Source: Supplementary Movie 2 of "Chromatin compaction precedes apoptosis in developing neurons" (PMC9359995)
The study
The authors film chromatin in the nuclei of mouse cortical neurons, taken from newborn pups and grown in culture, to compare neurons that survive with neurons that die in different ways, either on their own or after drug treatment.

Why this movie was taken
It is one of five example movies, each following a neuron at day 8 in culture. The description mentions no death-inducing drug for this cell. The neuron carries H2B::mCherry, a fluorescent histone delivered by a virus under a neuron-specific promoter; it labels chromatin, shown here in grey, and brighter areas mean more labelled histone signal. Spinning disk confocal, one image every 10 min; 7 planes 2 µm apart were taken per time point and projected into one image for analysis (the movie is probably such a projection). The printed clock runs from -30 to 380 min; the first 30 min are probably the baseline. Single panel. The scale bar is probably 10 µm, as stated for the companion movie.

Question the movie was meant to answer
Do the distribution of chromatin and the size and shape of the nucleus change over about 7 h, and if so, how and when?

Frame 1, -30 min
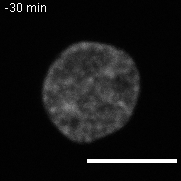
The nucleus of a postmitotic cortical neuron holds its genome as chromatin, DNA wound around histones, and H2B::mCherry built into those nucleosomes reports where chromatin is dense or sparse. In mouse neurons generally, pericentromeric heterochromatin gathers into compact chromocenters, often beside nucleoli, more heterochromatin is tethered to the lamina, and looser, transcribed euchromatin fills the space between. Lamins, osmotic balance and the cytoskeleton together set nuclear size and shape. Because this neuron no longer divides, any large rearrangement over the coming 7 h would point to a change in its physiology or to death: known forms include shrinkage with condensation and fragmentation in apoptosis, and swelling or early shrinkage with clumping in necrotic or excitotoxic injury.

At the start, the nucleus is intact and its chromatin mostly open. It is rounded, with one flatter side, and about 11 µm across if the bar is 10 µm. The histone signal is a fine mesh with a slightly denser rim, probably lamina-associated chromatin, and a few modestly brighter patches that are probably chromocenters. Chromatin-poor pockets are probably nucleoli, though the projection blurs them. The mesh is about one and a half times more contrasted than in the study's other example neurons at their start, including an untreated survivor. That could be ordinary cell-to-cell variation or sharper focus, but slight early granulation cannot be excluded. No condensed masses or fragments are visible, and one frame cannot show whether this state is stable.

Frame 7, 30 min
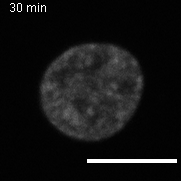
The neuron keeps its chromatin open while its nucleus enlarges for a short time and then returns to its starting size. Projected area grows steadily by about 14% from -30 to 0 min, then falls back to near its starting value by 30 min, a larger swing than the few percent by which an untreated surviving neuron of the study varies over the whole recording. The H2B signal dims as the area grows, as expected if the same chromatin spreads through a larger nucleus, so mild swelling by water uptake is possible; flattening under cytoskeletal tension could also widen the outline. The signal stays dim as the area falls back, so a taller nucleus or a focus change may contribute. Bleaching is probably a minor cause, because the surviving neuron hardly fades over this time.

The envelope is somewhat angular up to -10 min, then by 0 min it has rounded into a smooth, tilted oval and the former flat side has mostly filled out. Inside, the brightest probable chromocenter cluster spreads and dims around the same step, while small foci come and go and a chromatin-poor pocket near one edge persists. Tilting or local chromatin movement could explain the rearranged mesh; the abrupt step at the probable end of baseline could also reflect handling or refocusing. Nothing condenses.

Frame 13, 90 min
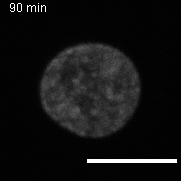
The neuron keeps its genome mostly open and its nucleus intact, with no condensation yet, although the nucleus is slowly losing projected area. The tilted oval rounds up as it shortens along its long axis, and one lower flank flattens slightly by 80-90 min. The area falls by about 6% over this hour, which continues a steady decline that has taken about 14% off since 0 min, more than the study's untreated surviving neuron varies. Slight tilting, relaxing cytoskeletal tension or a small volume loss could each cause it. Without condensation this is not pyknosis, but a slow start of shrinkage cannot be excluded.

A broad, histone-rich patch, probably clustered chromocenters, stays beside a chromatin-poor pocket throughout, and a small focus recurs on the pocket's other side. This arrangement fits heterochromatin bordering a nucleolus, and its stable position argues against much in-plane rotation during this hour. Finer foci appear and vanish between time points, probably from local chromatin motion and small focus shifts. The pocket near the opposite edge, prominent until about 60 min, becomes shallower, so it may have moved in depth or been covered by neighbouring chromatin. The thin, denser rim persists, suggesting that peripheral chromatin remains tethered to the lamina.

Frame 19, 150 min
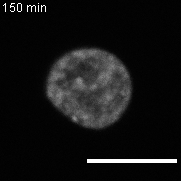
The neuron's nucleus is now shrinking and its chromatin is compacting, a clear departure from the earlier stability. Projected area falls by about a quarter over the hour, from roughly 11 to 9 µm across, with the largest step between 110 and 120 min and slower loss afterwards. The H2B signal brightens as the area falls, opposite to bleaching, as expected if the same nucleosomes are packed into less space.

The fine mesh also coarsens: from 120 min, chromatin-poor pockets, perhaps around nucleoli, stand out between thicker chromatin-rich bands, and a probable chromocenter beside one pocket becomes more distinct by 150 min. The outline stays smooth, flattened along one flank, without fragmentation.

Water and ion loss, with chromatin collapsing as ions and crowding change, is a plausible cause. A soma losing adhesion and rounding up could also reduce projected area, but the coarsening favours some real condensation. This may be early pyknosis, though the death mode is unclear; the slight earlier area loss may have been its onset.

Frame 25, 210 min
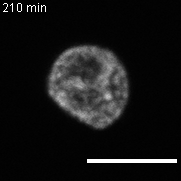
The neuron keeps compacting its chromatin although its nucleus has stopped shrinking. Projected area loses a last 6% to reach a low at 170-180 min, then regains about 4% by 210 min, while the H2B signal brightens and separates further into dense and sparse domains. The contrast between domains climbs most clearly from 180 min, just as area stops falling. The probable chromocenter beside the large pocket extends into a thick band by about 170-180 min, and the pocket itself, perhaps nucleolar, clears most from 180 min. A second compact focus emerges across the nucleus around 180-190 min and sharpens to 210 min, as chromatin along the flattened flank also grows denser.

Condensation is therefore probably not just passive crowding. In other cells, ATP depletion frees Mg2+ and polyamines, which compact chromatin and widen the spaces between (PMC4635527, PMC3694102); an early apoptotic program, ionic imbalance or falling transcription could do something similar here. Sharper focus might add contrast, but the stepwise trend argues against that alone.

The flank straightens to a blunt corner, perhaps under uneven cytoskeletal force. The rim is continuous and there are no fragments or smooth, dense balls, so this is not late apoptosis, but an early stage remains possible and the fate is open.

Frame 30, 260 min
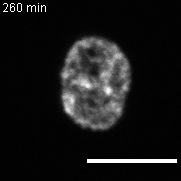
The neuron keeps condensing its chromatin with little change in projected nuclear area, strengthening the view that compaction is more than crowding in a shrinking nucleus. The probable chromocenter band softens until 230 min, then sharpens and brightens to 260 min. The compact focus and the dense chromatin along the formerly straight flank also intensify, while a chromatin strand increasingly divides the large pocket. Existing heterochromatin is probably gathering nearby chromatin, widening chromatin-poor spaces.

The nucleus itself is being remodelled from a rounded shape about 9 µm across into an oval roughly 8 by 10 µm. It narrows and lengthens gradually, with the largest narrowing at 250-260 min, when the blunt corner rounds off and shallow indentations mark both sides. The band and focus draw closer but keep their arrangement, so deformation or tilting fits better than in-plane rotation. Uneven cytoskeletal pressure or a collapsing soma could squeeze it. The rim grows patchier but stays continuous, without fragmentation; this looks like progressive injury, with death still unproven.

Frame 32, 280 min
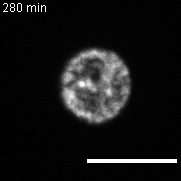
The nucleus abruptly rounds up between 270 and 280 min, after apparently being squeezed further at 270 min, when the half beyond the side indentations narrows and a small bump appears at its edge. Within one interval the oval becomes a nearly perfect circle about 8 µm across: its long axis shortens by nearly a quarter, its short axis hardly changes, and the indentations vanish. Such a sudden recoil suggests that the forces stretching and flattening the nucleus were released, probably by failing cytoskeleton or adhesion in a dying soma. A soma rounding up by actomyosin contraction, as in apoptotic cells (PMC8508646), or plasma membrane rupture could also do this, but the histone marker cannot show either. The nucleus has probably become taller: projected area falls by about 20% while the mean H2B signal rises only about 7%, so most of that fall need not be volume loss.

The chromatin keeps its layout as it is pushed together. The chromocenter band breaks into a bright focus and a strand, the opposite focus dims, perhaps through a depth shift, and the dense rim thickens. No fragments appear, but condensation and rounding can come before fragmentation in apoptosis, so the death mode stays open and death itself remains unproven.

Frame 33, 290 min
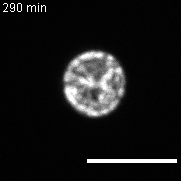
The neuron is now probably losing real nuclear volume while its chromatin condenses rapidly. In 10 min the already rounded nucleus shrinks almost evenly, from about 8 to 7 µm across, and its projected area falls by roughly another 20%. Rounding alone explains this poorly; if the nucleus is near-spherical, the volume loss approaches 30%. The mean H2B signal rises by nearly 40%, about what the same histones packed into that smaller volume would give. Water and ions are probably leaving, bringing nucleosomes closer.

The brightening is not uniform, because the chromatin also sorts into a coarse scaffold. The chromocenter focus and strand become one thick band, a second thick band forms opposite and almost meets it centrally, and the rim thickens into dense, uneven segments. The large upper pocket fills partly with diffuse signal, while a darker one opens beneath the bands' junction.

This strongly suggests advancing pyknosis. Dense chromatin gathering at the periphery can precede fragmentation in apoptosis, so the intact outline does not argue against it.

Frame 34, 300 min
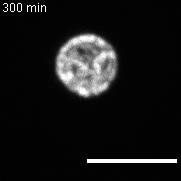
The neuron's nucleus shrinks much more slowly after the fast loss of the previous interval: it stays about 7 µm across, with projected area down by about 8%. Its chromatin pattern changes more than in any other 10 min of the movie. The two thick bands that almost met centrally separate: one thins and dims, while the other stays dense and hooks into the rim. Diffuse histone signal largely fills the dark pocket beneath their former junction, and a smaller pocket clears within the large upper one.

At the periphery, chromatin merges into a smoother, more continuous arc along the upper side, whereas the dense lower crescent breaks into separate clumps with a shallow notch between two of them. Chromatin may be collapsing onto the lamina and into local clumps. However, the whole nucleus also moves about 2.3 µm in this interval, without in-plane rotation, and the contrast between its domains softens. It may therefore have tilted or shifted in depth as the soma lost anchorage, which would bring different chromatin into view; stage drift cannot be excluded either. Part of the apparent rearrangement is thus uncertain. The notch is not fragmentation.

Pyknosis remains likely, its death mode unresolved.

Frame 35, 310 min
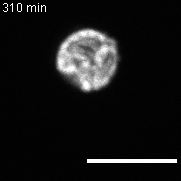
The neuron's pyknotic nucleus is losing its even, round margin, so the peripheral chromatin shell, and perhaps the lamina beneath the envelope, is probably giving way locally. Overall width stays about 7 µm, but between two dense clumps on the lower flank, where the rim was already thin at 300 min, the strong H2B signal retreats inward and leaves only a faint haze out to roughly the old boundary. Chromatin may have detached there and collapsed toward the clumps, leaving a dilute, still enclosed sector; a dent or a shift in depth could look similar. On the opposite shoulder, a small, weakly labelled bulge appears where the rim is also thin, consistent with a bleb at a weak spot.

Elsewhere the upper arc and thick band persist, while the thinner band resolves into a strand and a central focus. Cleavage of lamins by caspases or calpain could cause such weakening, but this is a guess. The clumps remain connected, so this may precede fragmentation without yet being it.

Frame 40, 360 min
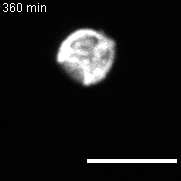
The neuron goes on compacting its chromatin into a dense peripheral crescent, while its nucleus shrinks more slowly, losing about 15% of its projected area in 50 min, most of it by 340 min. The H2B signal brightens steadily, and the upper arc thickens and merges with the clump beside the dilute sector; display saturation there may hide finer structure. The large upper pocket narrows, while the lower clump spreads along the rim.

The dilute sector widens mostly by 320 min and then keeps a faint outer edge near the old contour. Its persistence weakens the depth-shift explanation and favours chromatin having withdrawn from a still enclosed space, with the haze being sparse chromatin or freed histones. Small protrusions appear on and below the opposite shoulder at 320 min; the lower one fades, while the shoulder stays angular. They are probably blebs or buckles where the envelope is weakening; in other apoptotic cells, blebs form where the lamina has thinned (PMC8508646).

Advanced pyknosis is now well supported. Marginal crescents also occur in apoptosis, but no separate fragments have formed, and little changes after 350 min, so condensation may be nearing its limit.

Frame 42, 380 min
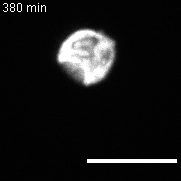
The neuron's nucleus and chromatin have almost stopped changing. From 360 to 380 min projected area falls and mean H2B signal rises by only about 2% each, and the chromatin pattern is nearly the same, so condensation has almost reached its limit. The remaining brightening goes mostly to the dense crescent and lower clump, which a dense band joins along the inner edge of the dilute sector; saturation there limits the reading.

The dilute sector keeps its faint outer edge, which still fits chromatin withdrawn inside a partly retained envelope. A stable, dense end state like this suggests that the active rearrangement is over.

Over the movie, projected area falls by about two thirds without separate fragments, so this neuron very probably died by pyknosis. Apoptosis fits best. The nucleus did not swell as its chromatin clumped, unlike the study's necrosis-like example, whose area grows by more than half before it shrinks. Lack of fragments is no argument against apoptosis, because one of the study's staurosporine-treated apoptotic neurons also ends as a single dense, angular nucleus. Histone signal alone cannot show caspase activity or plasma membrane rupture, so this remains an inference from the shape of the process.

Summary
A neuron's nucleus keeps its size and chromatin arrangement through a balance of lamina tethering, cytoskeletal force, ions and water. H2B::mCherry reports how densely nucleosomes are packed. From -30 to 90 min this neuron keeps a fine, open chromatin mesh in a nucleus about 11 µm across, which enlarges by about 14% up to 0 min and then slowly declines. Between 90 and 150 min, mostly at 110-120 min, the nucleus shrinks to about 9 µm and the mesh coarsens. From 150 to 260 min area changes little, even regaining a few percent after 180 min, yet chromatin keeps separating into dense and sparse domains, while the nucleus is later squeezed into an oval. It rounds up abruptly at 270-280 min, then shrinks to about 7 µm by 290 min, probably through water and ion loss. From 310 min chromatin withdraws from one sector and gathers into dense peripheral masses, reaching a near-stable state about 6.5 µm across by 350-380 min without separate fragments. This is very probably pyknotic death. The authors class it as spontaneous apoptosis, which the movie fits; its trigger and molecular pathway are not visible.

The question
Yes: both chromatin distribution and nuclear size and shape change strongly. Chromatin goes from a fine mesh (-30 min) to coarser domains (150 min), strong granulation (180-270 min), thick bands and rim (280-300 min), then dense peripheral masses beside a dilute sector (380 min). Projected area falls by about two thirds, in two main steps around 110-120 and 270-290 min, whereas an untreated surviving neuron varies by only a few percent. The strong granulation comes after the first shrinkage but before the final collapse. Shape goes from rounded to oval by 260 min, circular at 280 min, then angular from 310 min. The movie answers this clearly for this one neuron, and only partly how volume changes, because a projection hides height. On death mode, the nucleus does not swell as its chromatin clumps, unlike the study's necrosis-like example, whose area grows by more than half; and a staurosporine-treated apoptotic neuron also ends unfragmented. Apoptosis is therefore favoured, but not proven by the histone signal.

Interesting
First, chromatin keeps condensing at 150-260 min while area barely changes, so compaction may have its own driver, such as an apoptotic program or ATP loss freeing Mg2+ and polyamines (PMC4635527). A staurosporine-treated neuron of the study also grows more granular at constant area before it collapses. I am moderately sure, since hidden height loss could contribute. Caspase, ATP and Mg2+ sensors with full 3D volume measurement would test it.

Second, the squeezed nucleus recoils into a circle within 10 min, just before rapid shrinkage. Apoptotic actomyosin contraction acts on the nucleus in other cells (PMC8508646), so the squeeze may be contractile and the recoil its release; detachment or plasma membrane rupture could also do it. The recoil is clear; its cause is a guess. Faster imaging with actin and membrane reporters plus a membrane-impermeant dye, with and without actomyosin inhibitors, could separate these.

Third, a dilute sector appears at 310 min and keeps a faint outer edge to the end, suggesting chromatin detached from a partly retained envelope, perhaps after lamin cleavage. I am moderately sure of the withdrawal, less of the cause. Lamin B1 and inner-membrane reporters, with caspase or calpain inhibitors, would test it; photobleaching could distinguish freed histones from sparse chromatin in the haze.

